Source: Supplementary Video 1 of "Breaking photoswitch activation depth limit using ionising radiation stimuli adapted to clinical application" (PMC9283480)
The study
The authors made cis-GdAzo, a light-sensitive azobenzene switch linked to a gadolinium chelate. They ask whether ionising radiation of the kind used in radiotherapy can act on it, and what this does to cultured cancer cells.

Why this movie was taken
It is a control with gamma-rays (2 Gy) but no cis-GdAzo. Cells are PANC-1, a human pancreatic cancer line, kept in PBS in the dark at 37 °C with propidium iodide (PI, 1 µM). Single panel: transmitted light in grey overlaid with PI fluorescence in red. PI marks cells whose membrane has become permeable. Live confocal imaging, 10x objective. The first frame is labelled "Before irradiation"; later images were taken every 5 min, and the last is labelled t = 30 min after irradiation. Scale bar 125 µm. The video was identified from file order, the irradiation labels and the absence of arrows in the two frames checked.

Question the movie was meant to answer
In cells given gamma-rays without the compound, does PI staining or cell appearance change over 30 min, and if so in which cells and when?

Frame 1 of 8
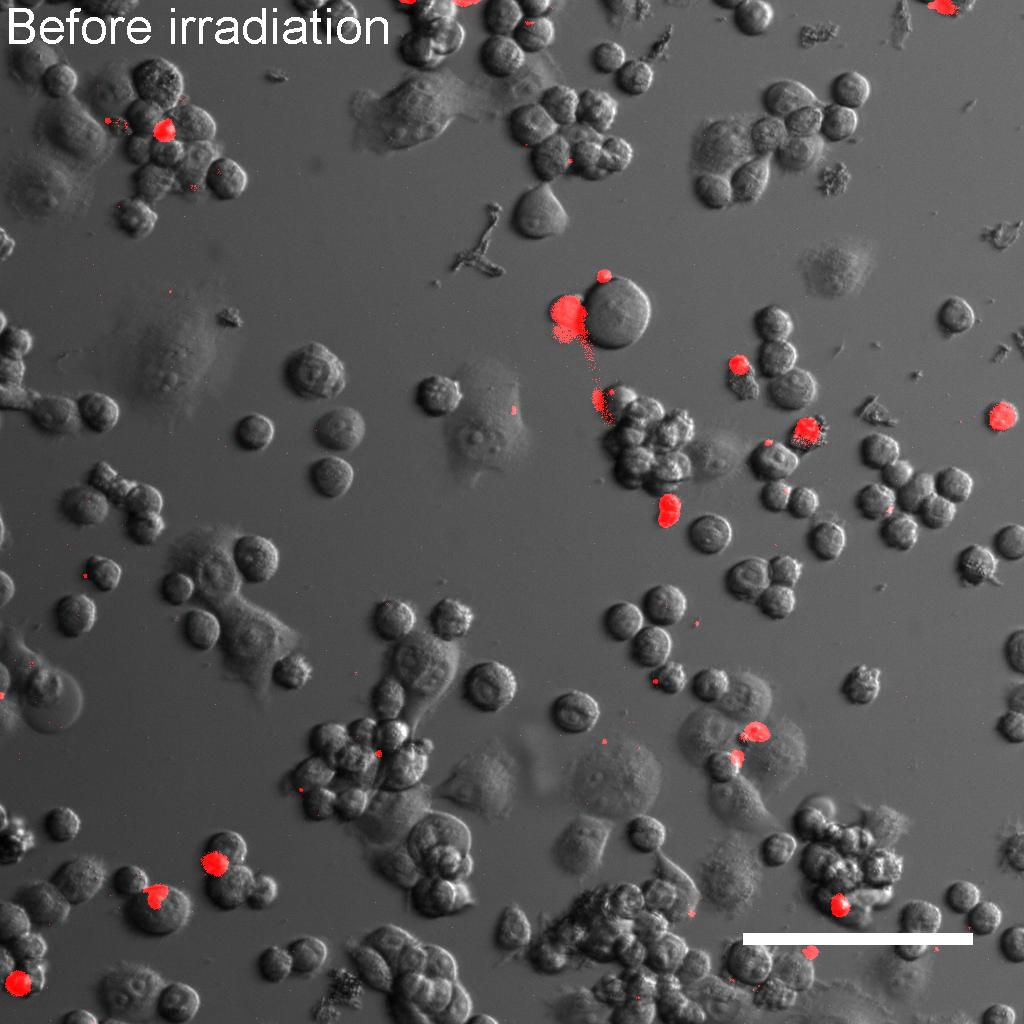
These PANC-1 cells depend on an intact plasma membrane to hold their ion gradients and keep out propidium iodide, a charged dye that brightens when it binds nucleic acids. A stained nucleus therefore means that the membrane has already failed. The experiment asks whether 2 Gy of gamma-rays alone, without cis-GdAzo, can breach that barrier within 30 min. In other work, such a dose mainly breaks DNA, and death typically follows over hours to days, often after faulty divisions, so rapid permeabilisation would be unexpected.

Before irradiation, most cells exclude PI, including the smooth rounded cells, the clumped ones and the thin, spread cells whose nuclei and nucleoli show through. The many round cells are probably loosely attached, perhaps from recent plating or time in PBS, and some have knobbly, blebbed surfaces while still excluding the dye. About twenty compact PI-positive bodies, several attached to unstained neighbours, are cells or remnants that died earlier. A stained strand running from one toward a cluster is probably DNA spilled from a ruptured cell. At the left edge a granular cell body carries a large clear balloon with almost no stain; it is probably a cell taking on water, so some cells are already swelling before any radiation. This existing damage is the baseline: only new staining in cells that now exclude PI would indicate fresh membrane failure.

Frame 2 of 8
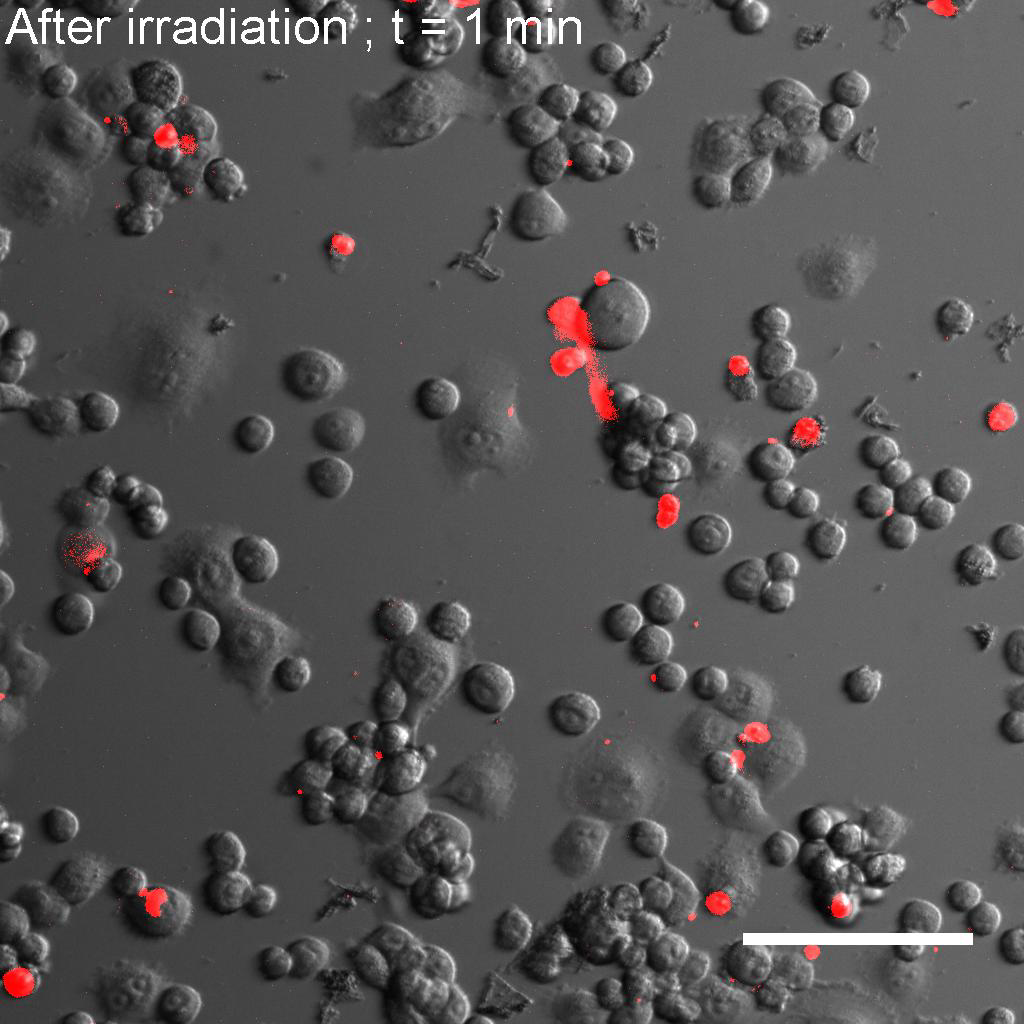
The PANC-1 cells largely keep their membrane barrier through the irradiation: nearly all that excluded PI before still do at 1 min. Most of the change in staining probably comes from dead material moving. One PI-positive body has left its unstained neighbours, while others now lie in formerly empty medium or over a spread cell. The strand beside the large round cell is denser, with about twice the stain, and has gained a stained body, fitting spilled DNA gathering dead remnants. A grainy patch in the upper-left clump could be a newly leaky cell or debris. A pale, speckled round body at the left lies where there was only medium, so it has probably drifted or settled in; its stain fills it only sparsely, and when it failed cannot be read here.

Several knobbly cells are now smooth, including isolated ones, so they have probably retracted blebs as cortical actin reassembled, which living cells can do. Two cells near the upper-left clump bleb more, while a teardrop-shaped cell near the top keeps its point against its neighbours. Handling or temperature changes could explain the bleb changes as well as radiation, since the gap between images includes the exposure and its length is not given.

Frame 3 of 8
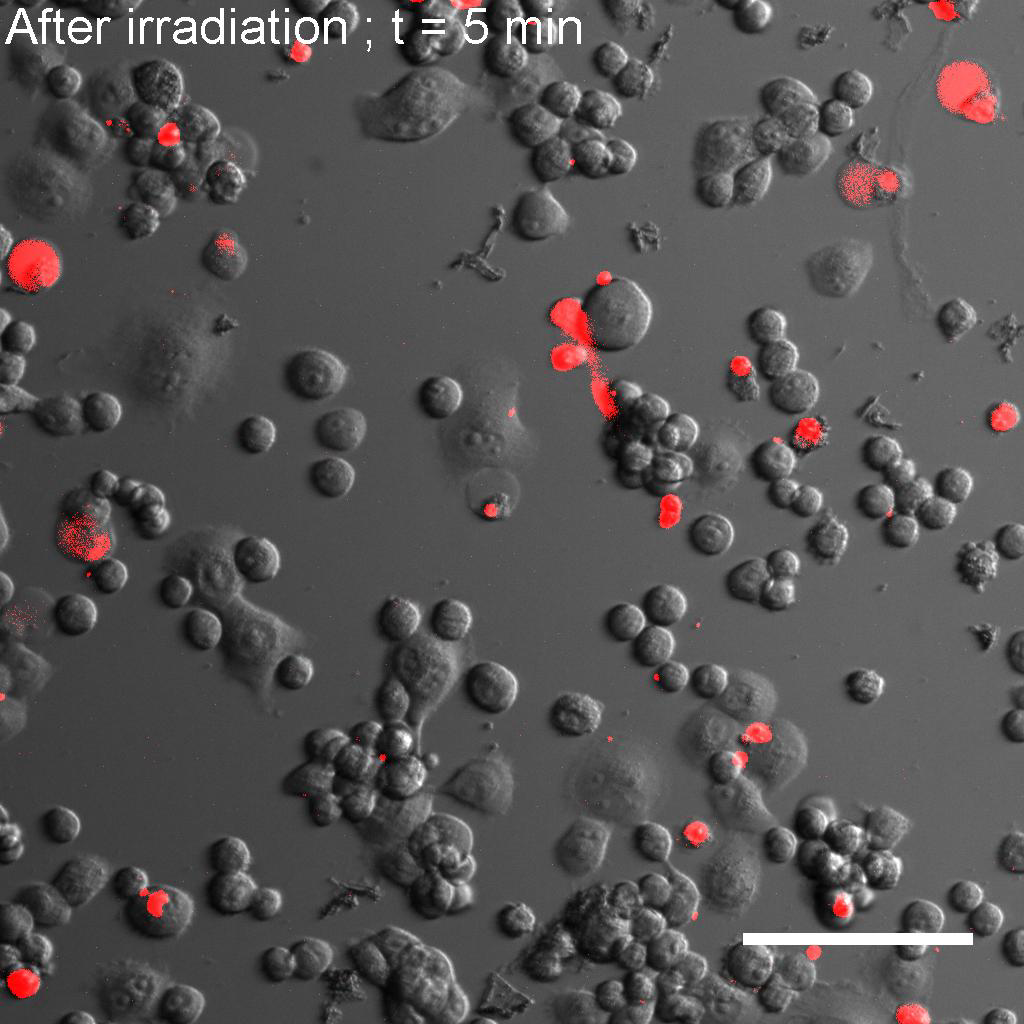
The attached PANC-1 population still keeps PI out at 5 min. PI-positive bodies have increased, but most of the additions lie where there was only medium at 1 min, so they are probably cells that died elsewhere and drifted or settled in. Several are swollen, with dye filling a large rounded body or a compact stained remnant inside a pale balloon, as in necrotic cells whose nucleic acids have spread through a leaky bag. When these cells failed cannot be read here. A long strand near two of them at upper right takes no visible PI, so it is more likely mucus, matrix or membrane than released DNA.

Two clear, rounded swellings have also appeared at the edges of the upper-left clump, nearly free of stain. They are probably cells taking on water, or large blisters on clump cells, whose membranes still hold. A third pale body just below the clump is stained only in part. The grainy patch within the clump has largely gone, so it was probably mobile debris rather than a newly leaky cell. The pale body at the left has about twice the stained area, making it a better candidate for ongoing dye entry, though it has also shifted.

Several isolated cells are now knobbly yet unstained: their cortex is probably detaching and contracting into blebs while the membrane stays sealed. With no unirradiated comparison, stress from PBS could explain this as well as radiation.

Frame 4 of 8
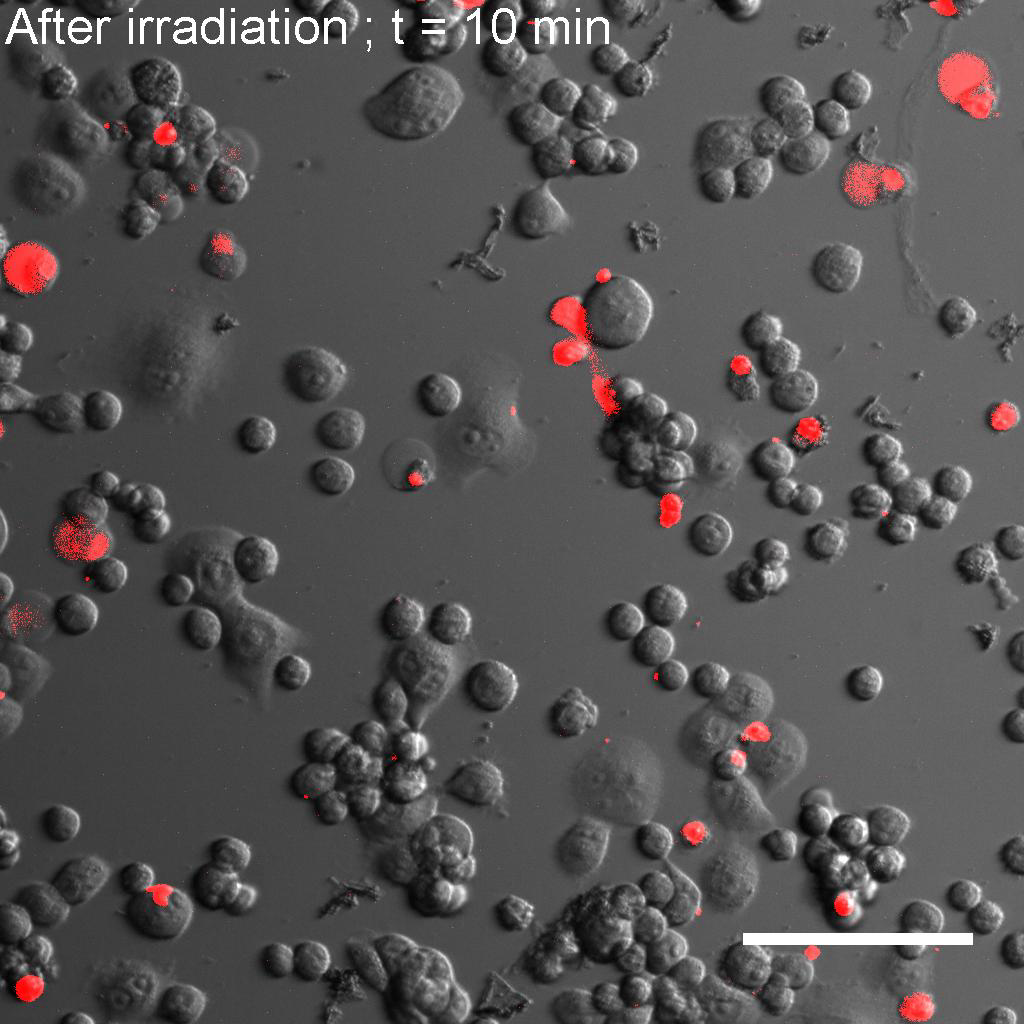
The attached PANC-1 cells still hold their membrane barrier at 10 min, while several spread cells are pulling in their edges. The angular cell at upper right has become nearly round, the cell near the top has drawn in its pointed end, and one beside the lower-central clump has contracted, leaving a spiky margin that probably consists of retraction fibres still stuck to the dish. All exclude PI, so this is probably actomyosin tension overcoming weakened adhesion; PBS lacking calcium and magnesium could cause it, as could stress from irradiation.

Blebbing is passing from cell to cell: some knobbly cells have smoothed, while others, including a small cluster right of centre, have become lobed without taking up dye.

The bright PI-positive bodies are largely the same ones, and the pale balloon with a stained remnant has drifted, confirming that dead material is mobile. A few swollen bodies, however, are gaining stain almost in place. Both clear swellings at the upper-left clump now hold their first cluster of PI speckles, and stain has increased in the pale body below the clump, in a faint body at the left edge and in a balloon at upper right. The first two are the best candidates so far for cells whose membranes are beginning to fail.

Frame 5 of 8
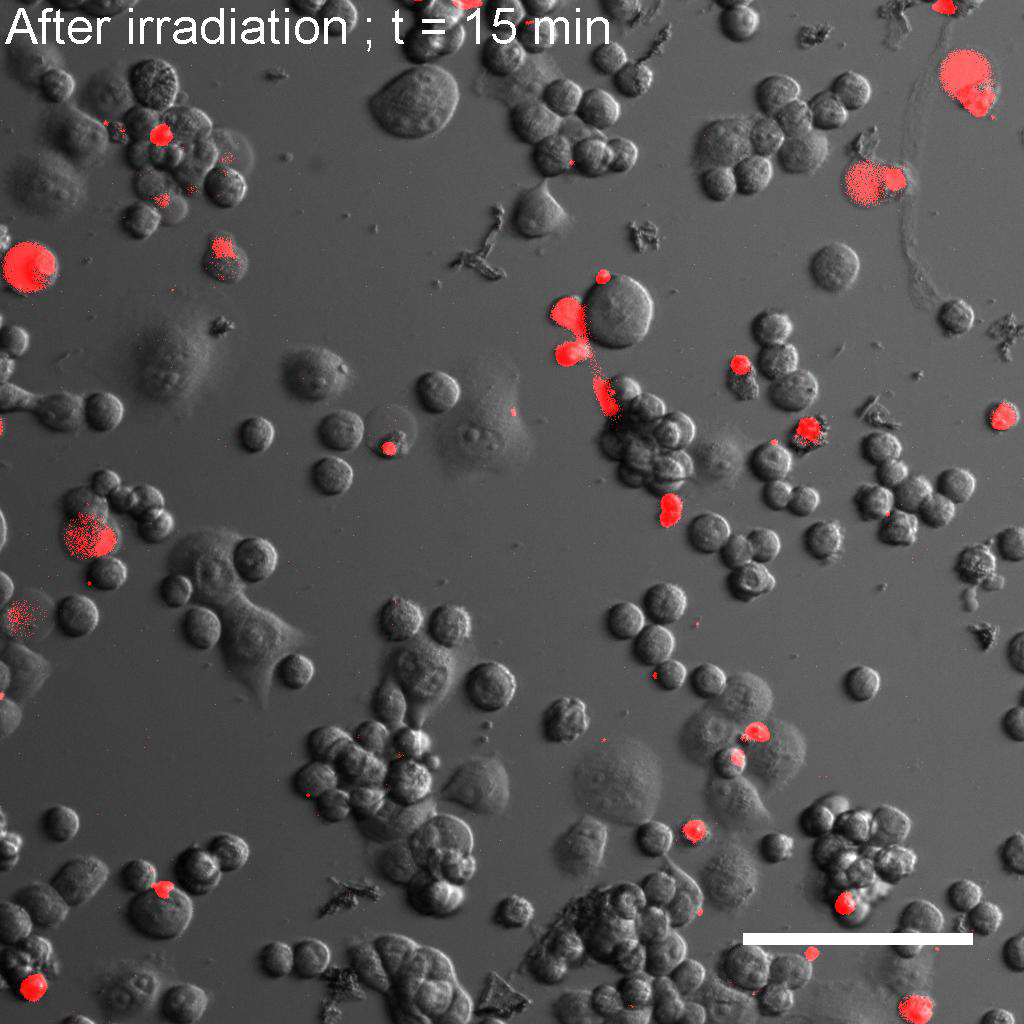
Most PANC-1 cells are reshaping reversibly while still keeping PI out at 15 min. In the lobed cluster right of centre two cells are now smooth and round while the third is still bulged, and a lobed group at lower left has resolved into smooth cells, so most of those bulges were probably blebs that the cells pulled back as actin reassembled beneath the membrane. Retraction of this kind needs a working, contractile cortex, so it argues against terminal blebbing. One isolated cell below centre remains knobbly, yet unstained.

The cell beside the lower-central clump has regained a broader, smoother outline, so its earlier contraction was not a committed step toward detachment. The cell near the top, by contrast, stays drawn in and rounded.

The bright dead bodies persist, and the balloon with the stained remnant has drifted on. At the upper-left clump the lower clear swelling now has about four times the stained area it had at 10 min, gathered at one side as if around a nucleus, while the upper one is about unchanged. The swelling has kept its place, so this is better explained by dye entering a failing cell than by passing debris. The spread cells and the solid round ones show no such filling.

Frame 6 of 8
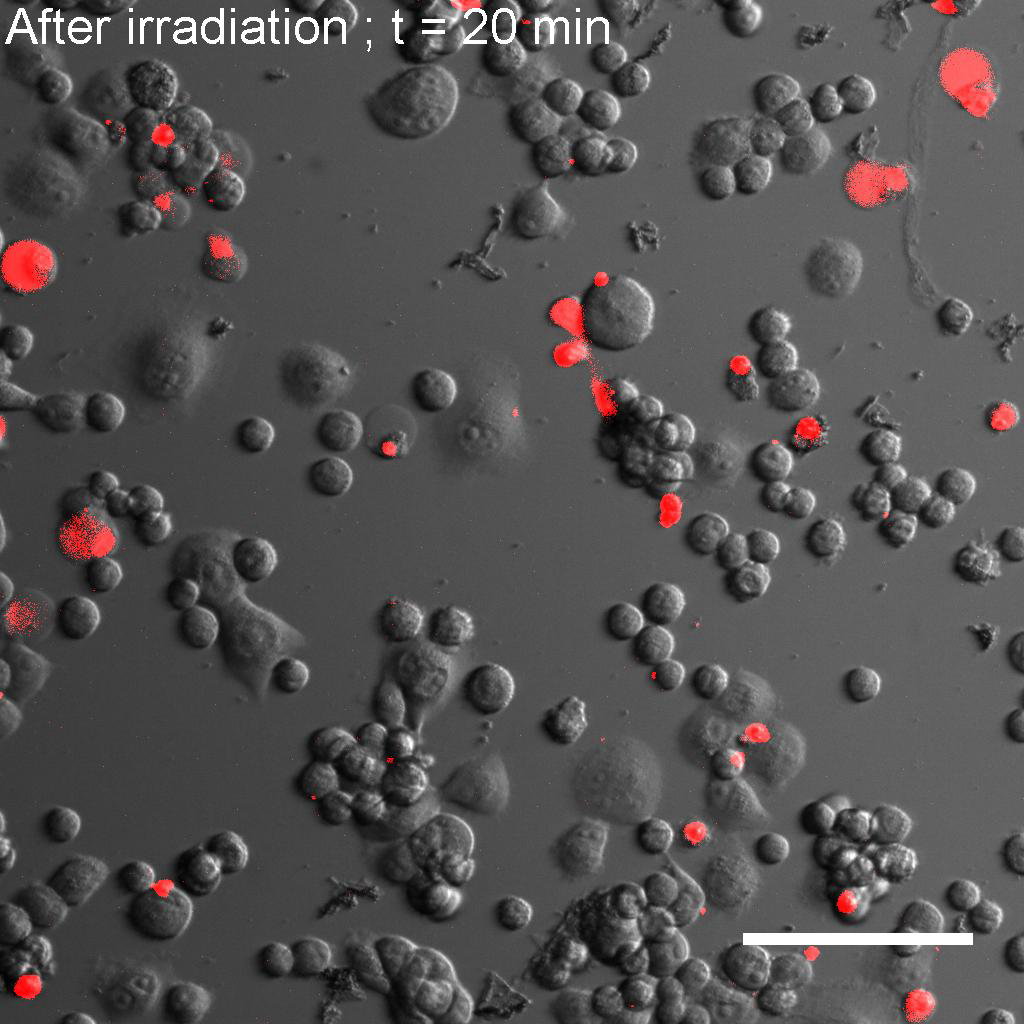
Most PANC-1 cells keep their membrane barrier at 20 min, and the spread cells still hold the dish with their nuclei visible. The once-angular cell at upper right, which had rounded up, now looks slightly broader and flatter, so it may be re-spreading. That would make its rounding, too, a reversible shift between cortical tension and adhesion. The cell beside the lower-central clump has a pointed edge again.

Blebbing continues in single cells: two small isolated ones in the lower field have smoothed, one beneath the upper-left clump has become lobed, and the knobbly cell below centre stays knobbly without stain. A cell at right has lost the rounded bulges below it and bears fine spikes, probably retraction fibres or filopodia.

The compact dead bodies are unchanged, but the swollen ones go on filling. Stained area has about doubled in the upper clear swelling at the upper-left clump and in the faint body at the left edge, and has risen by about half in the lower swelling, where dye now spreads from a dense core into the clear balloon. A neighbouring clump cell that excluded PI at 15 min shows its first speckles. This fits a slow leak in a few ballooned cells: PI reaches the nucleus and stained nucleic acid, or the dye itself, then spreads through the swollen body. The speck in the lower-central clump is too small to be a stained nucleus, so it is probably debris.

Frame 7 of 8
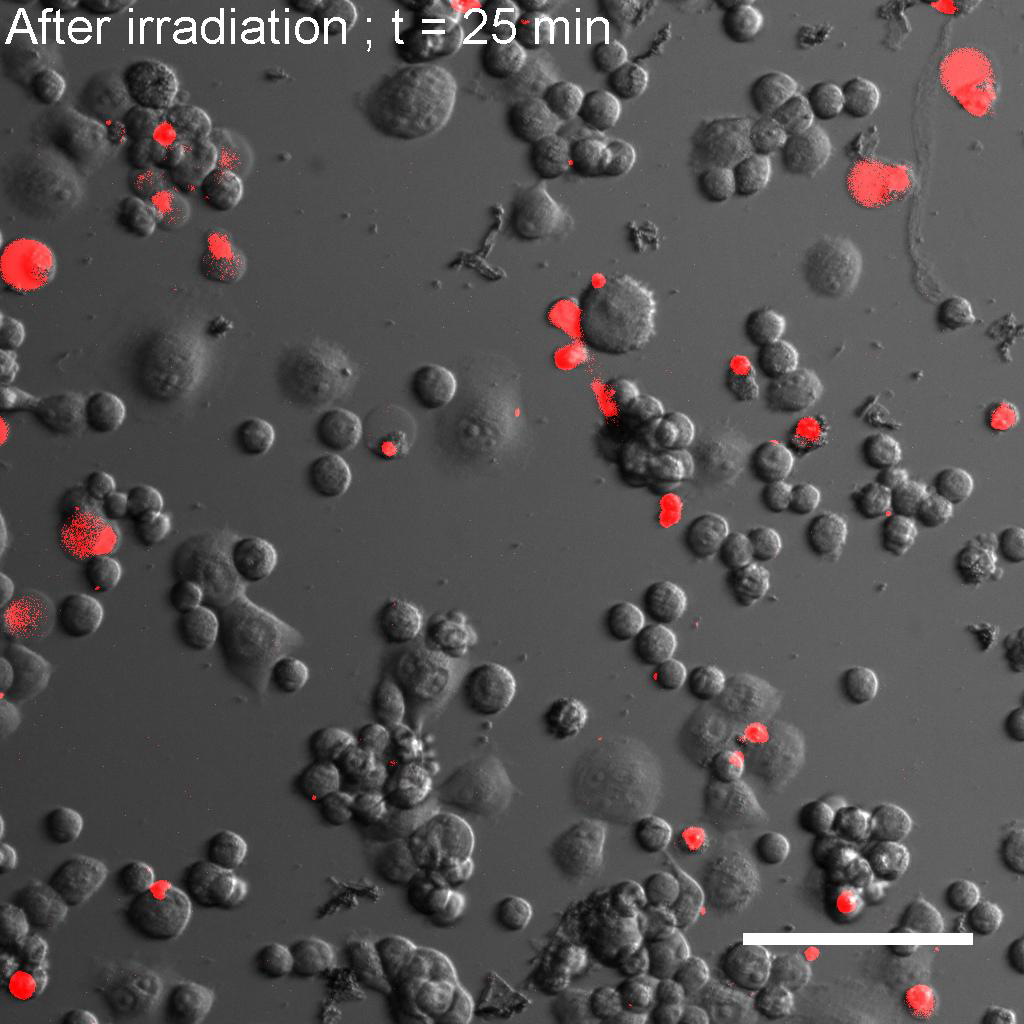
Most PANC-1 cells are still remodelling their surfaces at 25 min without losing the PI barrier. The large round cell beside the PI-positive strand, nearly smooth at 20 min, now has a scalloped margin, probably many small blebs or ruffles raised by its cortex. It excludes dye although dead remnants touch it, so that contact has not made it leaky.

One of the two round cells above the lower-central clump has gone from bumpy to strongly lobed, part of a small group at lower left has begun to bleb, and small blebs have multiplied on the clump's right edge. The spiny cell at right has become lobed again, so its smoother state was temporary, whereas a nearby fringed cell has smoothed. The knobbly cell below centre stays unstained.

The spread cells remain attached and unstained. Around the upper-left clump, however, PI keeps building: stained area has risen by about two thirds in the lower clear swelling and doubled in the upper one, and the neighbouring cell that showed its first speckles at 20 min now has a distinct patch. The pale body below the clump and the faint one at the left edge have also gained stain. Because these bodies hardly move while their stain grows, a few cells here are probably losing their membrane barrier, most of them already swollen. A new speck beside a round cell elsewhere is too small to be a nucleus.

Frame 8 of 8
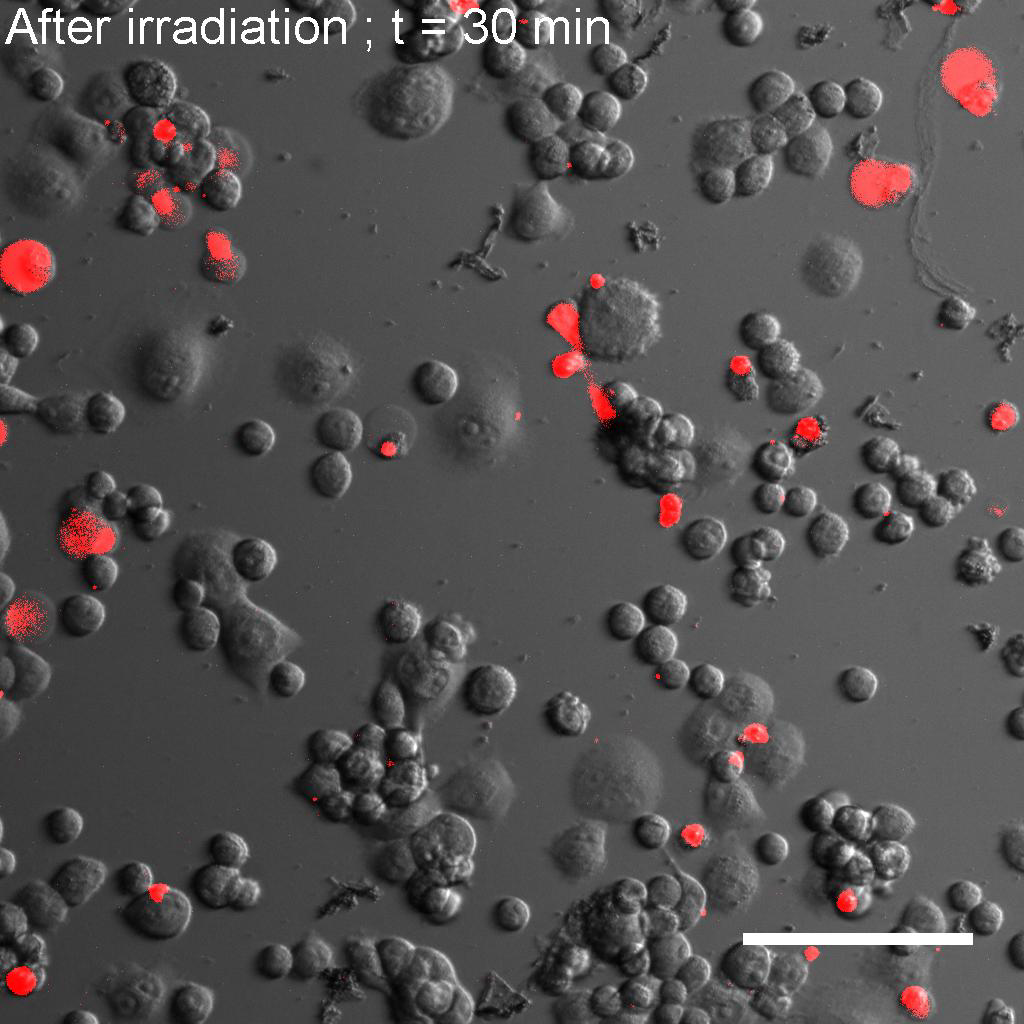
Most PANC-1 cells reach 30 min with their membrane barrier intact and their cortex still active. In the small cluster right of centre, two bumpy cells have smoothed while a smooth neighbour has become knobbly, so blebs are still forming and being withdrawn cell by cell. The large round cell keeps its scalloped margin, and the knobbly cell below centre remains lobed; both exclude PI, so even sustained surface activity has not led to leakage here. One round cell nearby has parted from its neighbours, probably through weak adhesion.

PI has gone on rising in the swollen bodies. At the upper-left clump the lower clear swelling now has a dense stained core at least as large as a nucleus, about 15 µm across, with dye spreading through the balloon around it. The upper swelling and the neighbouring cell have each gained more, as have the pale body below and the faint one at the left edge. These are probably real late membrane failures or their continuation, confined to a handful of cells.

Thus 2 Gy alone causes no general wave of permeabilisation in this field, but the field is not static. PI cannot reveal DNA damage or early apoptosis, so later death remains possible, and neither the blebbing nor these few failures can be assigned to radiation without an unirradiated comparison.

